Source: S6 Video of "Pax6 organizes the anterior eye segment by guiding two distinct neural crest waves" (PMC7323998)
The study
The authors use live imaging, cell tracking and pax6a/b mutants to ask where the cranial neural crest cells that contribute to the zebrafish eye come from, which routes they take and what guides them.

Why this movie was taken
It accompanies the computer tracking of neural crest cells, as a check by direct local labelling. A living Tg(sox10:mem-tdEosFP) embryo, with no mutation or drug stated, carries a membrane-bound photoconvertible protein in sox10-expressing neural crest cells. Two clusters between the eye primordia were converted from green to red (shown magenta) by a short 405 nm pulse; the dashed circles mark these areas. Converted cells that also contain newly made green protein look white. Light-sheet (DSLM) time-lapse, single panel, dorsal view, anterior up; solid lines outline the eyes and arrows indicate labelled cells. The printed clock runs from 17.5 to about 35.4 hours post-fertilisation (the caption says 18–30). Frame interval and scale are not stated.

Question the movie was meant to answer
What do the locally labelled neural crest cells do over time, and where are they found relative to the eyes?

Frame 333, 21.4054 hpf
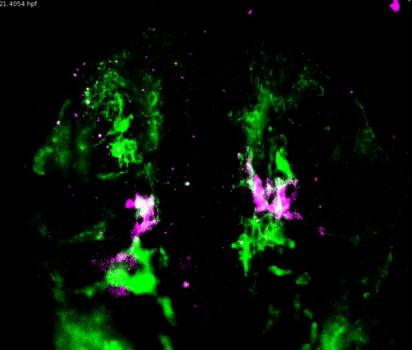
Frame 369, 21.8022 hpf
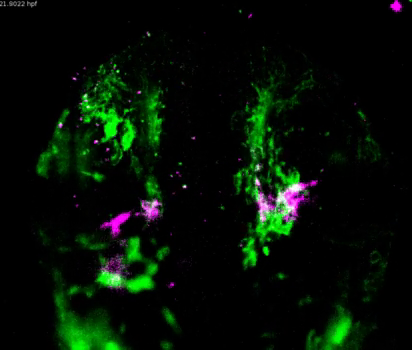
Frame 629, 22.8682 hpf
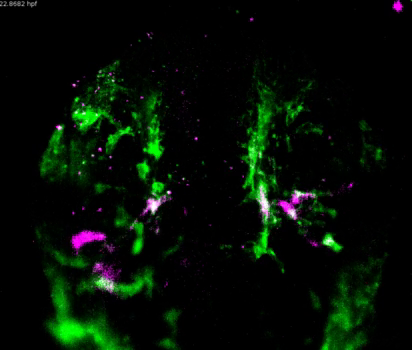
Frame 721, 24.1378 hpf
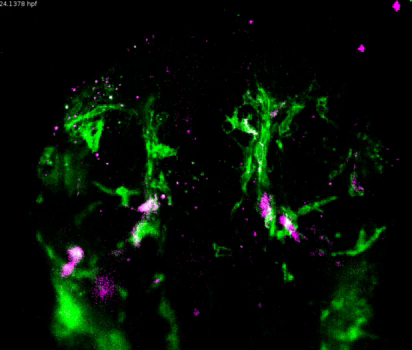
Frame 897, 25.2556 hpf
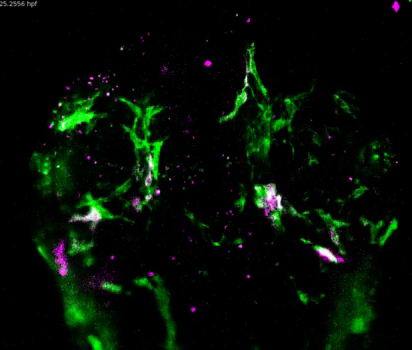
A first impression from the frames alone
The early posterolateral migrant stays almost purely converted while its former neighbours become double-labelled, suggesting that sox10 activity differs with route. Seen: the first cluster's axial strand is almost purely converted at 17.5 hpf and clearly double-labelled by about 19-20 hpf, so new unconverted tdEos appears detectable within a few hours. The cell that leaves this strand at about 21.5 hpf is almost purely converted beside a double-labelled neighbour. It stays so for hours, apart from one episode near 24 hpf better explained by overlap, and then fades. The second eye's rear-edge spindle also looks mainly converted by 26.7-27.4 hpf, while medial-column and eye-surface cells carry both forms. Established: sox10 is downregulated in ectomesenchymal crest and kept longer in pigment and neuro-glial lineages. Inference: the ratio of converted to new protein may act as a clock of recent sox10 promoter activity, with early posterolateral migrants shutting it down before or during departure. Uneven initial conversion, depth overlap and display thresholds are rival explanations.

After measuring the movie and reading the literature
One early-leaving crest cell shows no new reporter
In one zebrafish embryo, one neural crest cell leaving the midline cluster for the back of the eye showed no detectable newly made sox10 reporter for about 1.4 hours while the neighbour it left clearly carried it, but on the other side a double-labelled cell takes the matching route, so the difference does not simply follow route.

When tdEos is converted to red, green that appears later must be newly made, so colour can report recent sox10-reporter activity. The first reader saw one red-only cell leave a whitening midline strand for the back of the eye and proposed that reporter activity differs with route.

First, what failed. The route test came out against the claim: on the second eye's rear edge, one spindle is green-free at about 26.7-28.5 hpf and a later cell is double-labelled (ratio 0.78-0.96). The tests of cause, meaning raw 3D ratios, reconversion before departure and sox10 in situ, cannot be run on this movie.

The migrant itself is real: 1 of 1 on the first side. Once clear of the strand its green is 8-10 grey levels on a converted signal of about 150, against a floor of 8.2 +/- 1.8 from pure-magenta debris, while the neighbour carries about 0.8 as much green as red. The core stays at the floor from about 21.8 to 23.2 hpf, up to 5.7 h after the first printed time. It emerges as a green-free knob. After that, green is above the floor whenever measured. The rise near 24 hpf reverses within about an hour and a half and green objects pass by, so overlap is likely, but late recovery is not excluded.

The contrast is weaker than claimed. Green enters the strand first as bands continuous with unconverted cells, so whitening is partly mixing, and green display fades over hours. Of six departing or peripheral objects, one is at floor throughout its clear view, two for part of theirs, one is low but above floor, and two are double-labelled. No rule by route or departure time can be drawn.

The paper already owns the clock: first-wave cells do not regain green after 16 hpf, second-wave cells do until 20 hpf, and expression stops on entry to the eye. Fig 3G prints this magenta cell, arrowed as second wave, without comment on colour. By the colour rule of Fig 7, it would be first wave. That mismatch, in one cell, is what remains new. It may simply be a first-wave cell caught in the circle. S9 repeats the principle by region, not the single-cell case. Shut-off of sox10 in ectomesenchyme and periocular heterogeneity are known.

Verdict: one green-free migrant seen, for a shorter time than claimed; reporter silence likely but inferred; route dependence not supported. A new case of a known kind.

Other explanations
1. Uneven conversion or mixing makes the neighbour white. For: white cells rim both circles at the start; green bands enter from unconverted cells. Against: its colours correlate up to 0.88 and stay together; the paper reports true recovery in second-wave cells. It does not explain the migrant's lack of green. About 0.3 as main cause of the contrast.
2. Depth, bleaching or black-clipping hides the migrant's green. For: rendered display, global fading; right lateral box green falls 176->46 in about an hour (frames 53-117) while M stays 181-205. Against: bright sharp magenta with faint green cells visible nearby. About 0.15.
3. The migrant is a first-wave (1°NC) cell lying in the converted circle, silent by 16 hpf in the paper. For: no green regained, posterolateral course. Against: it leaves a medial strand late as a single cell; the authors' arrow calls it 2°NC. About 0.35; a special case of the explanation kept.
4. Slow recovery plus the ordinary shut-off by 20-22 hpf. For: the paper's timing. Against: several hours in the cluster with no visible green. About 0.25. (3 and 4 overlap with the explanation kept.)
5. Overlap accounts for all white. Against: isolated, wholly white cells at ratio about 1. Below 0.05.

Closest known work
Nearest: PMC7323998 (the source; passages and figures opened). Same line, assay and conclusion at population level, and it prints this magenta cell. Left as new: only the per-cell contrast inside one converted cluster, for one migrant, and its mismatch with the colour rule.
PMC3349740 (passages opened): ectomesenchyme precursors begin to downregulate sox10 at about 15.5 hpf and Twist1 loss makes it persist; same kind of lineage-linked shut-off, but arches and no photoconversion clock.
PMC7266958 (passages opened): periocular cells already heterogeneous for sox10, foxd3, pitx2 and foxc1 at 32 hpf; later stage, no shut-off history per cell.
PMC3601810 (abstract only): photoconversion fate mapping of cranial crest to the nose; not sox10 timing.
Six searches gave no abstract reporting single-cell green recovery by route in this cluster.

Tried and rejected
Route rule: rejected by the double-labelled follower on the second side's rear edge. Rule that early leavers are silent: dropped, because the right early piece is above floor and the right eye-surface piece is followed by green at the same site. Whole-box strand statistics cannot time recovery, because the box includes partly converted and unconverted cells. Automatic tracking of the migrant after about 23.3 hpf merges with green cells. Ratios across hours rejected because green fades globally. S9 read by region only. Annotated hold frames excluded.

